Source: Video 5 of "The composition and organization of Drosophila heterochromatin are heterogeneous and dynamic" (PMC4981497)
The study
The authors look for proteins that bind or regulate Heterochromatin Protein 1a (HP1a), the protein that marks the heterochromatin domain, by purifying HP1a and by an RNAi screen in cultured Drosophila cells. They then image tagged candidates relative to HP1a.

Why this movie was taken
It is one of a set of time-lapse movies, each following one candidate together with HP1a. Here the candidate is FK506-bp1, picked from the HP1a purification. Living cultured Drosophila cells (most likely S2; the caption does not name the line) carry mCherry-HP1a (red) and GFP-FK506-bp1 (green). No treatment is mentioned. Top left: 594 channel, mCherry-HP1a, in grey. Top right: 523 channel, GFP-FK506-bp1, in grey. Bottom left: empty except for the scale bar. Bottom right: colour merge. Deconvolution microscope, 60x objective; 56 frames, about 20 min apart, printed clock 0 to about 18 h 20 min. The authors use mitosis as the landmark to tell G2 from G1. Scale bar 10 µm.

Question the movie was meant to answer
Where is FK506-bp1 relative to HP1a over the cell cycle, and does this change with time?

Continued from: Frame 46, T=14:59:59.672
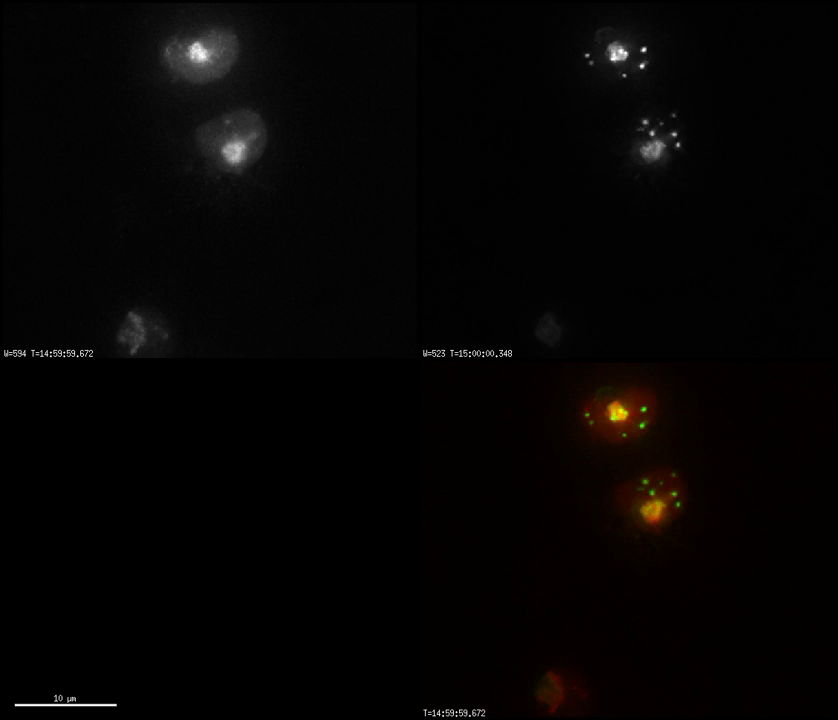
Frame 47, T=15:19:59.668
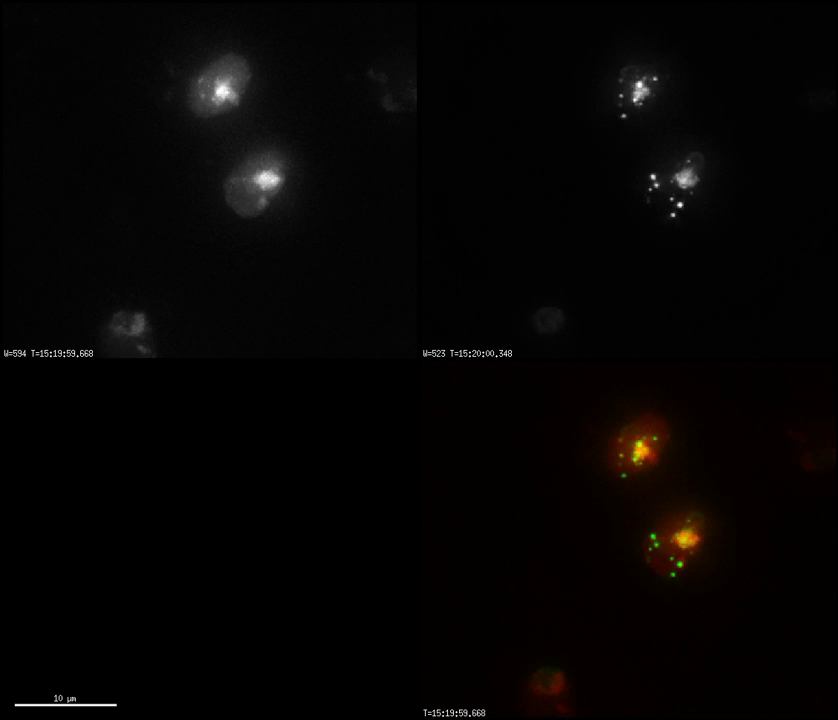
FK506-bp1 remains in the HP1a domain of both cells about twelve hours after mitotic exit, and neither cell shows mitotic release of HP1a. In the followed daughter the proteins still share one compact body. The domain and the foci have changed orientation, yet they still occupy opposite sides of the HP1a oval, as if heterochromatin and nucleolus keep one pole of a turning nucleus and the foci the other. A faint FK506-bp1 rim now extends from the domain to the oval's margin, away from most foci, as expected for a peripheral nucleolus. A few small foci lie close to the domain.

A weak HP1a spot again lies beside or over one focus; if it is the one seen at 15:00, HP1a may be a lasting minor component there.

The probable sister is less uniform: FK506-bp1 is brightest in spots along one side of the domain, while an HP1a lobe opposite has little. This again suggests selective enrichment, but foci lying above or below the domain could produce the same pattern.

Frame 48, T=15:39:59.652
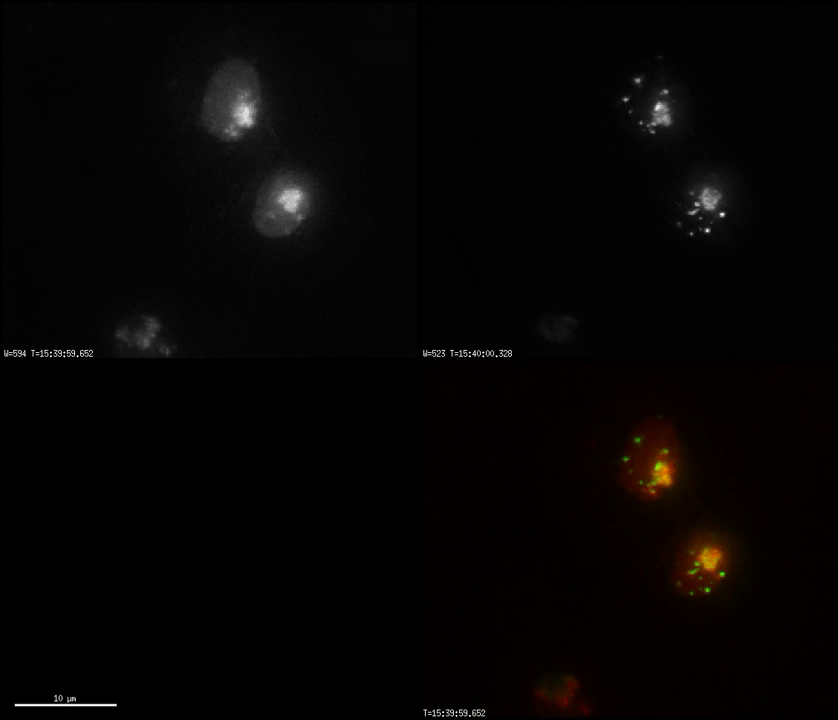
FK506-bp1 stays in the HP1a domain of both cells more than twelve hours after mitotic exit, with no sign of mitotic release or separation. In the followed daughter it fills a rounded HP1a body with a mottled texture. In the probable sister it covers most of the domain but is brightest at one end, and small HP1a patches alongside have little matching signal, so the unevenness persists even as the outline changes.

The sister's domain now also lies near one margin of an HP1a oval about 8 µm long, with foci scattered across the rest. Its nucleus thus has the same layout, heterochromatin to one side and foci in the remaining nucleoplasm. In the followed daughter some foci are elongated or touching, perhaps through clustering or movement during exposure.

A very faint HP1a thread runs from the sister toward the followed daughter, outside both ovals. It could be a lasting cytokinetic bridge, but a thin cell protrusion is equally possible.

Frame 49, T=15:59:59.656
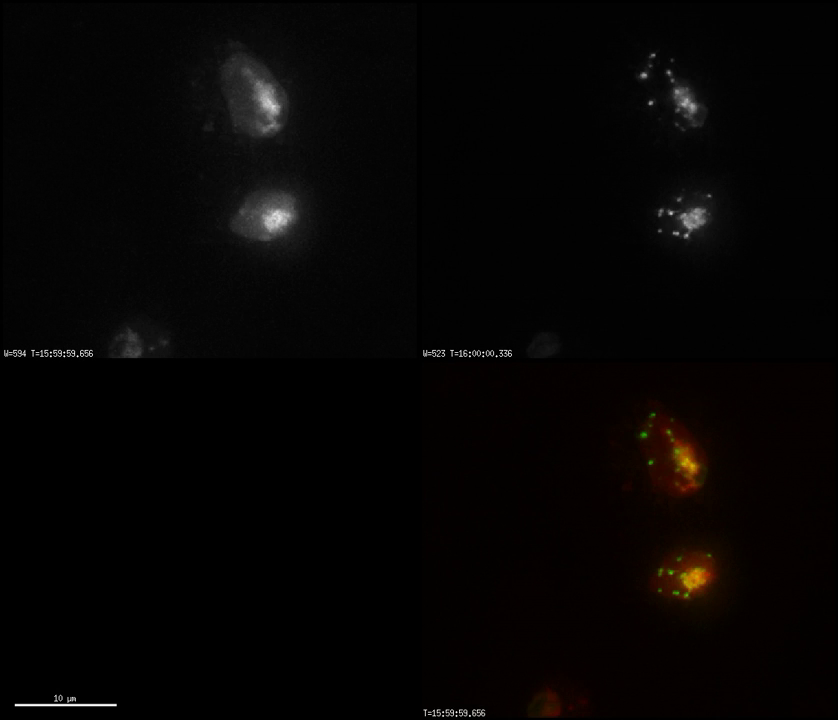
FK506-bp1 stays in the HP1a domain of both cells nearly thirteen hours after mitotic exit, and neither cell releases HP1a. In the followed daughter it still fills the compact domain, with most foci across the rest of the HP1a oval.

In the probable sister, HP1a now forms a long band and a smaller lobe along one margin of the oval. FK506-bp1 is strongest in spots on the band and sparse on the lobe. It also weakly fills a rimmed, rounded area about 3 µm wide between and beside them, where HP1a is lower. A nucleolus flanked by heterochromatin at the nuclear edge fits well. It resembles the body FK506-bp1 occupied before the first division, but with the domain still enriched and rotation likely, this is not evidence of a new departure.

The HP1a thread is no longer visible, and the cells lie slightly farther apart, so the idea of a bridge remains unsupported.

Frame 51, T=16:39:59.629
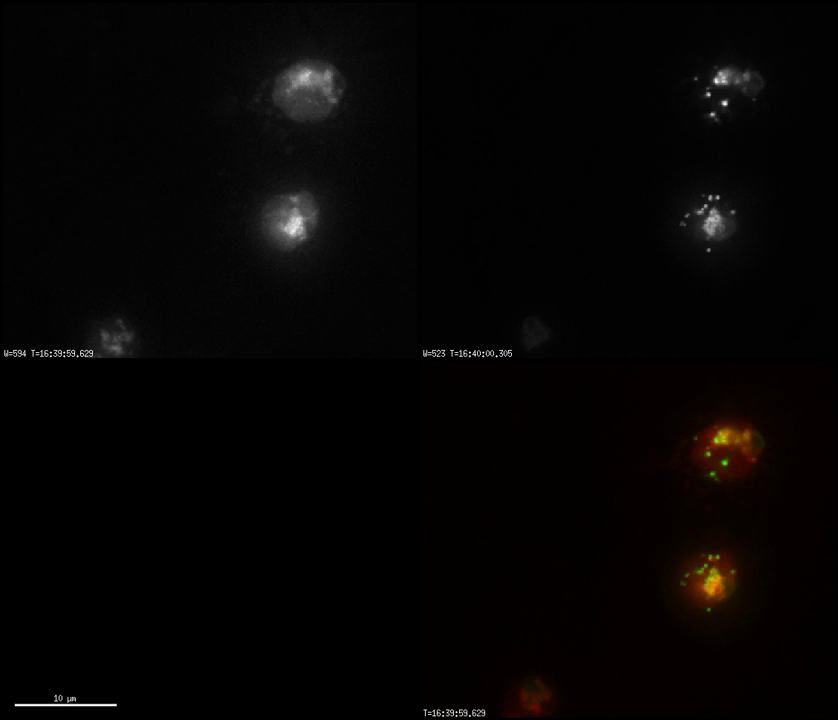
FK506-bp1 stays in the HP1a domain of both cells more than thirteen hours after mitotic exit, but in the probable sister the two proteins match less well. Its compact HP1a domain has opened into a patchy band or arc about 5 µm long. By 16:40 FK506-bp1 is strong at one end, weaker toward the other, and weakly fills a rimmed body 2–3 µm wide beyond that end, where HP1a is low.

That body persists from 16:00 while the cell turns, and it stays at the inner edge of the HP1a oval, so it is probably a real compartment, most likely the nucleolus. The heterochromatin nearest it is thus the part poorest in FK506-bp1 relative to HP1a. The pattern resembles the pre-mitotic nucleus at 02:20, but HP1a-rich patches still hold FK506-bp1, and rotation could contribute.

The followed daughter keeps strong overlap, with a rimmed area reappearing beside the domain by 16:40 and a small HP1a spot again near outlying foci. Neither cell releases HP1a.

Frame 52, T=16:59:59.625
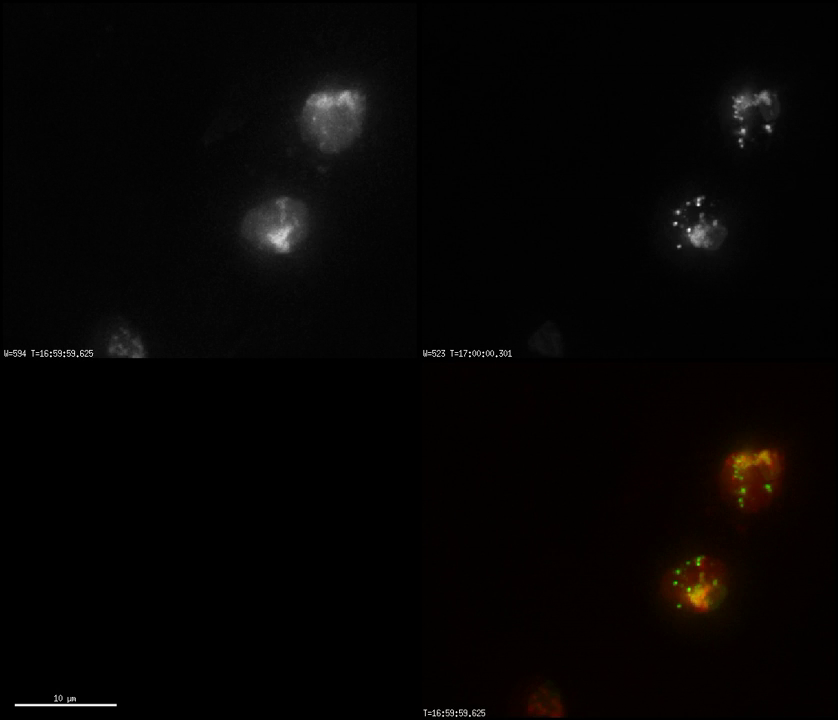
FK506-bp1 still occupies the HP1a domain in both cells nearly fourteen hours after mitotic exit, and the mismatch in the probable sister has not progressed toward separation. There, FK506-bp1 is now clearly present at both ends of the HP1a arc, but relative to HP1a it is still poorer at the end beside the faint rimmed body. The imbalance has therefore outlasted a change of view. The body still lies beside the arc, and a similar one sits against the followed daughter's domain, as expected for a nucleolus bordered by heterochromatin.

In the followed daughter, HP1a also forms a thin extension from the compact domain almost across the oval, with FK506-bp1 weak along part of it. This is probably chromatin crossing the nucleus, which fits the oval being nuclear and the foci lying among or beside chromatin. Neither cell releases HP1a, so there is no sign of mitosis.

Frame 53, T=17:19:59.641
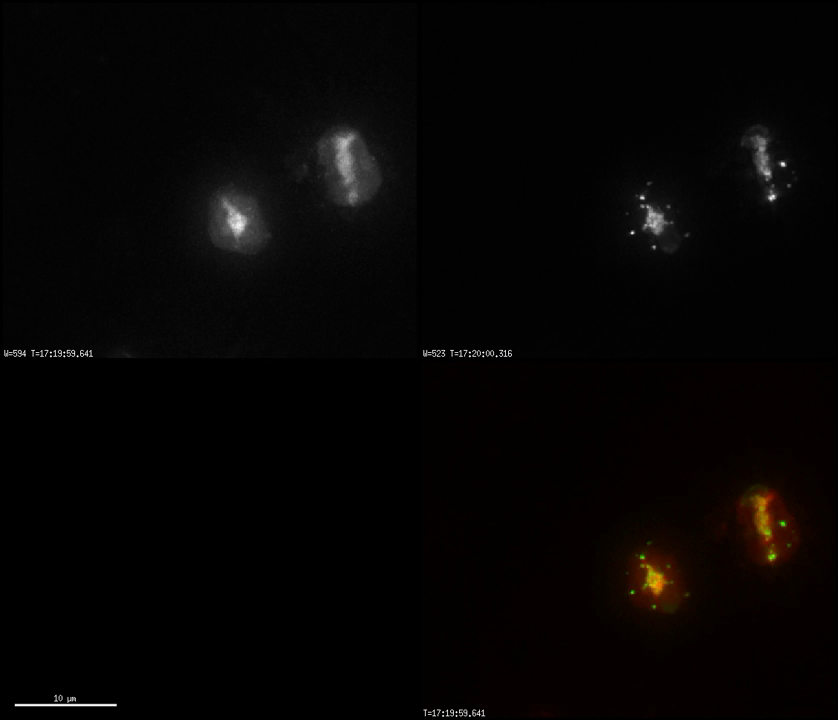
FK506-bp1 remains with HP1a in both cells about fourteen hours after mitotic exit. In the probable sister, HP1a now forms a bar about 7 µm long, spanning nearly the whole faint oval, and FK506-bp1 follows most of it. It is again lowest relative to HP1a at the end beside the rimmed body and higher toward the far end. The bar resembles a metaphase plate, but HP1a was released and spread through the cell in the earlier mitosis and here stays concentrated inside a sharply bounded nucleus. The bar is therefore more likely the earlier arc seen edge-on.

In the followed daughter, the shared domain now lies near the middle of its oval, with a tapering HP1a extension toward one margin. The faint rimmed FK506-bp1 bodies, one in each cell, lie at the margin of the ovals, as expected for peripheral nucleoli. The followed daughter's foci surround the domain, within the oval or close to its edge, so most are probably nuclear and some could be attached to the nuclear envelope.

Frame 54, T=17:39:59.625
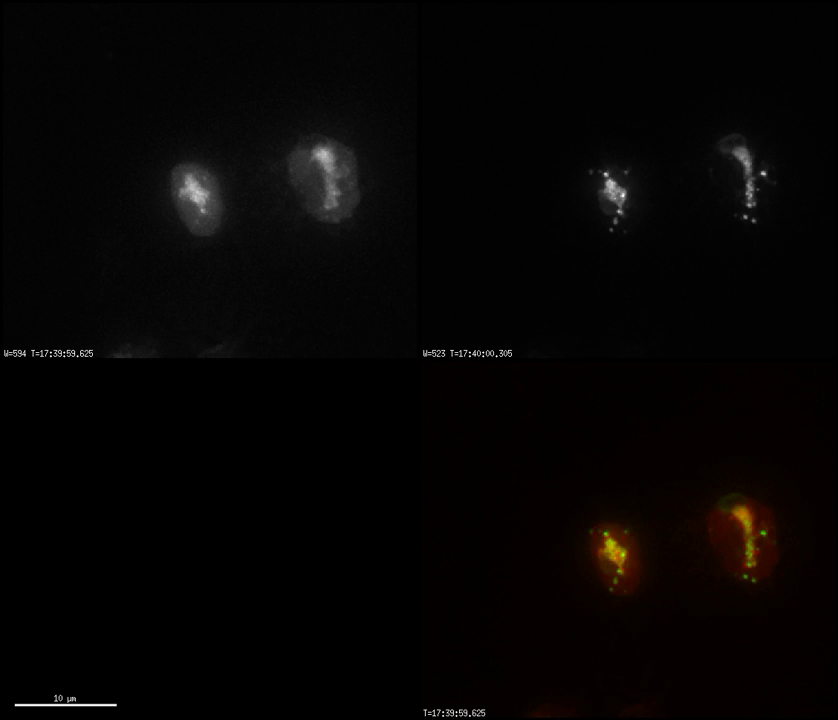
FK506-bp1 stays in the HP1a domain of both cells more than fourteen hours after mitotic exit, and neither cell releases HP1a. The probable sister's bar now bends into an uneven, hooked band, which supports a heterochromatin arc seen from another angle and makes a metaphase plate still less likely.

The two proteins differ in balance along that band. HP1a is strongest at the hooked end, whereas FK506-bp1 breaks into granules along the other arm and is richer there relative to HP1a. This again suggests that HP1a amount alone does not set FK506-bp1 level, although foci lying over the arm could contribute.

A faint rimmed FK506-bp1 body sits beyond the hooked end, just inside the oval's margin. In the followed daughter, a similar body now lies against the domain. Nucleoli flanked by heterochromatin would fit both, with rotation explaining the changed view. That daughter's foci include a short chain leading from the domain toward one pole of the nucleus, so some may follow chromatin.

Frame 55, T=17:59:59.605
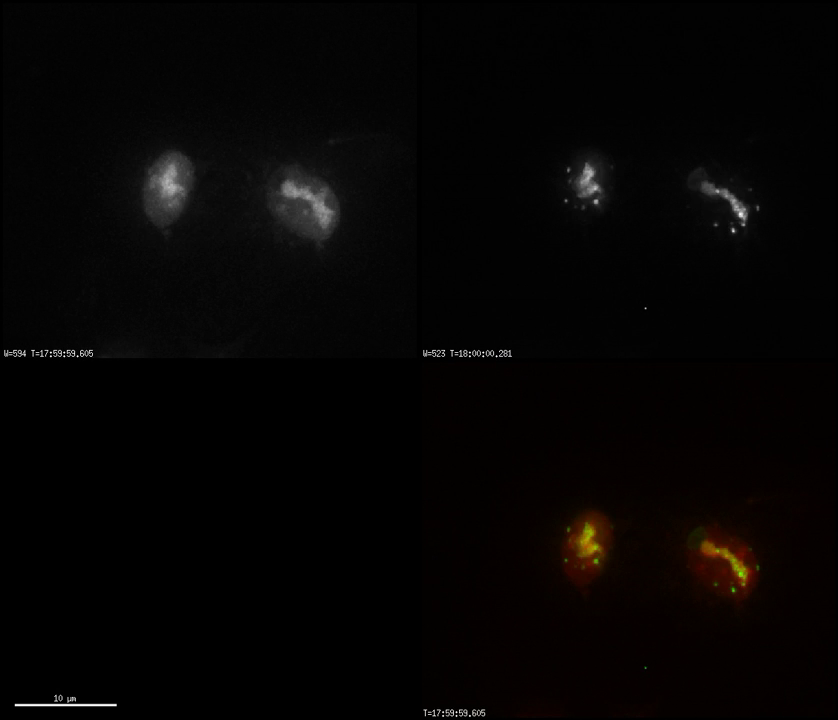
FK506-bp1 keeps the same uneven pattern in the probable sister's heterochromatin while the cell turns, which makes regional differences within the domain more likely than chance overlap with foci. HP1a again forms a thick knob at one end, beside the faint FK506-bp1 body. FK506-bp1 is modest on that knob and becomes brighter and more granular toward the far end. Different repeats or partner proteins could set this, or depletion next to the nucleolus, but the frames do not identify the cause.

In the followed daughter, FK506-bp1 still covers a bent HP1a domain. The chain of foci seen at 17:40 is gone, with the remaining foci scattered around the domain, so the idea that they follow chromatin is weaker.

A faint tapering tail extends beyond each HP1a oval, probably cytoplasm drawn into a protrusion, whereas the brighter oval keeps a sharp edge as a nucleus would. Neither cell releases HP1a, so both remain in interphase more than fourteen and a half hours after mitotic exit.

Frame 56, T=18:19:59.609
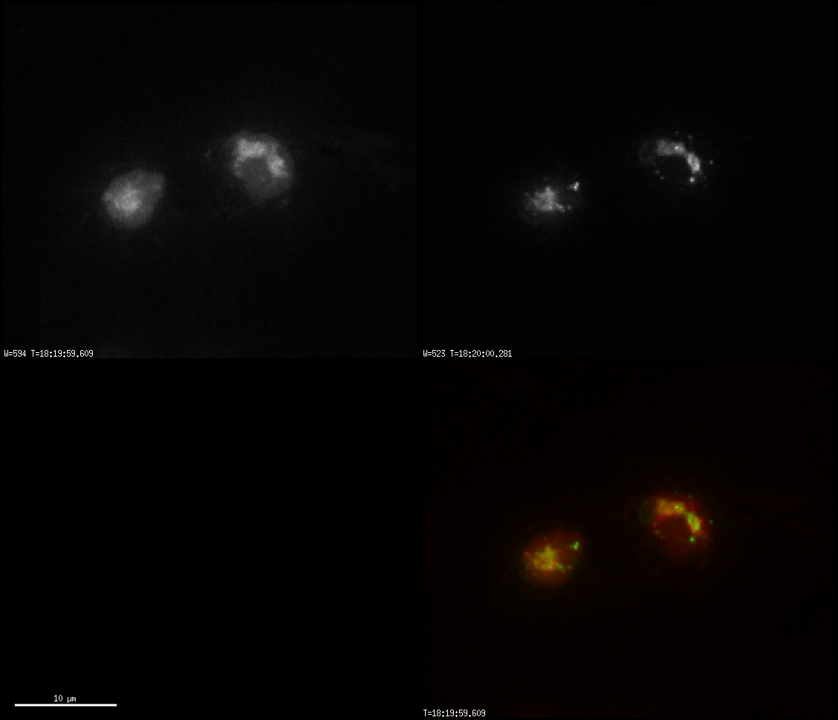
FK506-bp1 is still in the HP1a domain of both cells at the end of the movie, about fifteen hours after mitotic exit, and neither cell has released HP1a. In the probable sister, the heterochromatin curves around an area about 3 µm wide with only the weak HP1a of ordinary nucleoplasm. FK506-bp1 follows the curve, still richest relative to HP1a away from the faint rimmed body, so its uneven pattern survives another turn. The body stays at the nuclear margin, next to the FK506-bp1-poor end, and remains the best candidate for the nucleolus. In the followed daughter, FK506-bp1 fills a ragged domain, with foci clustered on one side.

Both HP1a domains now cover about 9–11 µm² with lower peak intensity, against about 4 µm² at 15:20, so heterochromatin has probably loosened or spread late in this interphase, though orientation and focus contribute.

Overall, FK506-bp1 joins HP1a at mitotic exit and stays through a long interphase. Its loss from heterochromatin was seen only before the first division, probably in late G2 or prophase; without a second division, the movie cannot show whether this recurs each cycle.

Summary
HP1a packs pericentromeric repeats into a heterochromatin domain, leaves it in mitosis and rebinds at exit. FK506-bp1, a probable histone-chaperone-like prolyl isomerase, shares this domain for most of the movie and also weakly fills a rimmed body at the nuclear edge, probably the nucleolus. At 00:00 it overlaps much of HP1a. By 02:20 its level on HP1a has fallen to about 30% although HP1a stays, leaving the rimmed body, nuclear edge and nucleoplasm. At 02:40 HP1a spreads through a rounded cell while some FK506-bp1 stays in the central chromosome area. At 03:00, in the pinched cell, they return side by side; from 03:20 they share the daughter chromatin, and by 04:00 FK506-bp1 is back at its starting level relative to HP1a.

It stays there for about fifteen hours, with neither daughter dividing again, while the nuclei enlarge. Separate FK506-bp1 foci, present in the mother and gone by 02:20, reappear from about 06:00, reach about 17 in one daughter by 12:20, then fall to about a dozen. They lie within the nuclear outline or at its edge. Late in the movie the heterochromatin spreads into arcs, and in the probable sister FK506-bp1 is poorest on the part beside the nucleolus-like body.

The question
The movie answers partly. FK506-bp1 overlaps HP1a through most of interphase, and the relation changes once, around division: overlap at 00:00, near-separation at 02:20, HP1a release at 02:40, side-by-side return at 03:00 and shared daughter chromatin from 03:20. Overlap is then clear at 04:00, 07:00, 14:20 and 18:20. Division places the separation in late G2 or prophase and the rejoining at mitotic exit and early G1. There is no S-phase marker here. In this study's PCNA movie, replication foci appear between one and two hours after division and are few or absent by eleven to twelve hours, so the overlap here probably spans S phase and reaches into G2. Only one division was followed, so recurrence is untested. Overlap at this resolution does not show direct binding.

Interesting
1. FK506-bp1 leaves heterochromatin before HP1a does. Its nuclear total changes little between 01:20 and 02:20, and the rimmed body does not clearly brighten, so the protein redistributes through the nucleus and does not simply move into that body. Endogenous fly FKBP39 is nucleolar (PMC4414354), so the body is probably the nucleolus. The departure is convincing in one cell; its cause is unknown. Fibrillarin and lamin markers, more divisions and Cdk1 inhibition would test it.

2. FK506-bp1 relative to HP1a is lowest at the arc end beside the nucleolus-like body and higher away from it, in every frame from 16:40 to 18:20. FK506-bp1 may prefer particular repeats or partners. Confidence is moderate, since one cell was measured and overlying foci could contribute. Satellite-specific FISH in optical sections, plus HP1a depletion, would separate these.

3. Mostly HP1a-poor nuclear FK506-bp1 foci vanish before mitosis and build up again in interphase. Between 10:40 and 12:20 their share of the signal doubles while the total rises little, suggesting exchange with heterochromatin. They could be nuclear bodies or aggregates of excess tagged protein; depth is not resolved. Dim neighbours keep FK506-bp1 mainly in a round body without heterochromatin enrichment, so expression level may matter. Endogenous tagging, a nuclear-envelope marker and photobleaching would help.

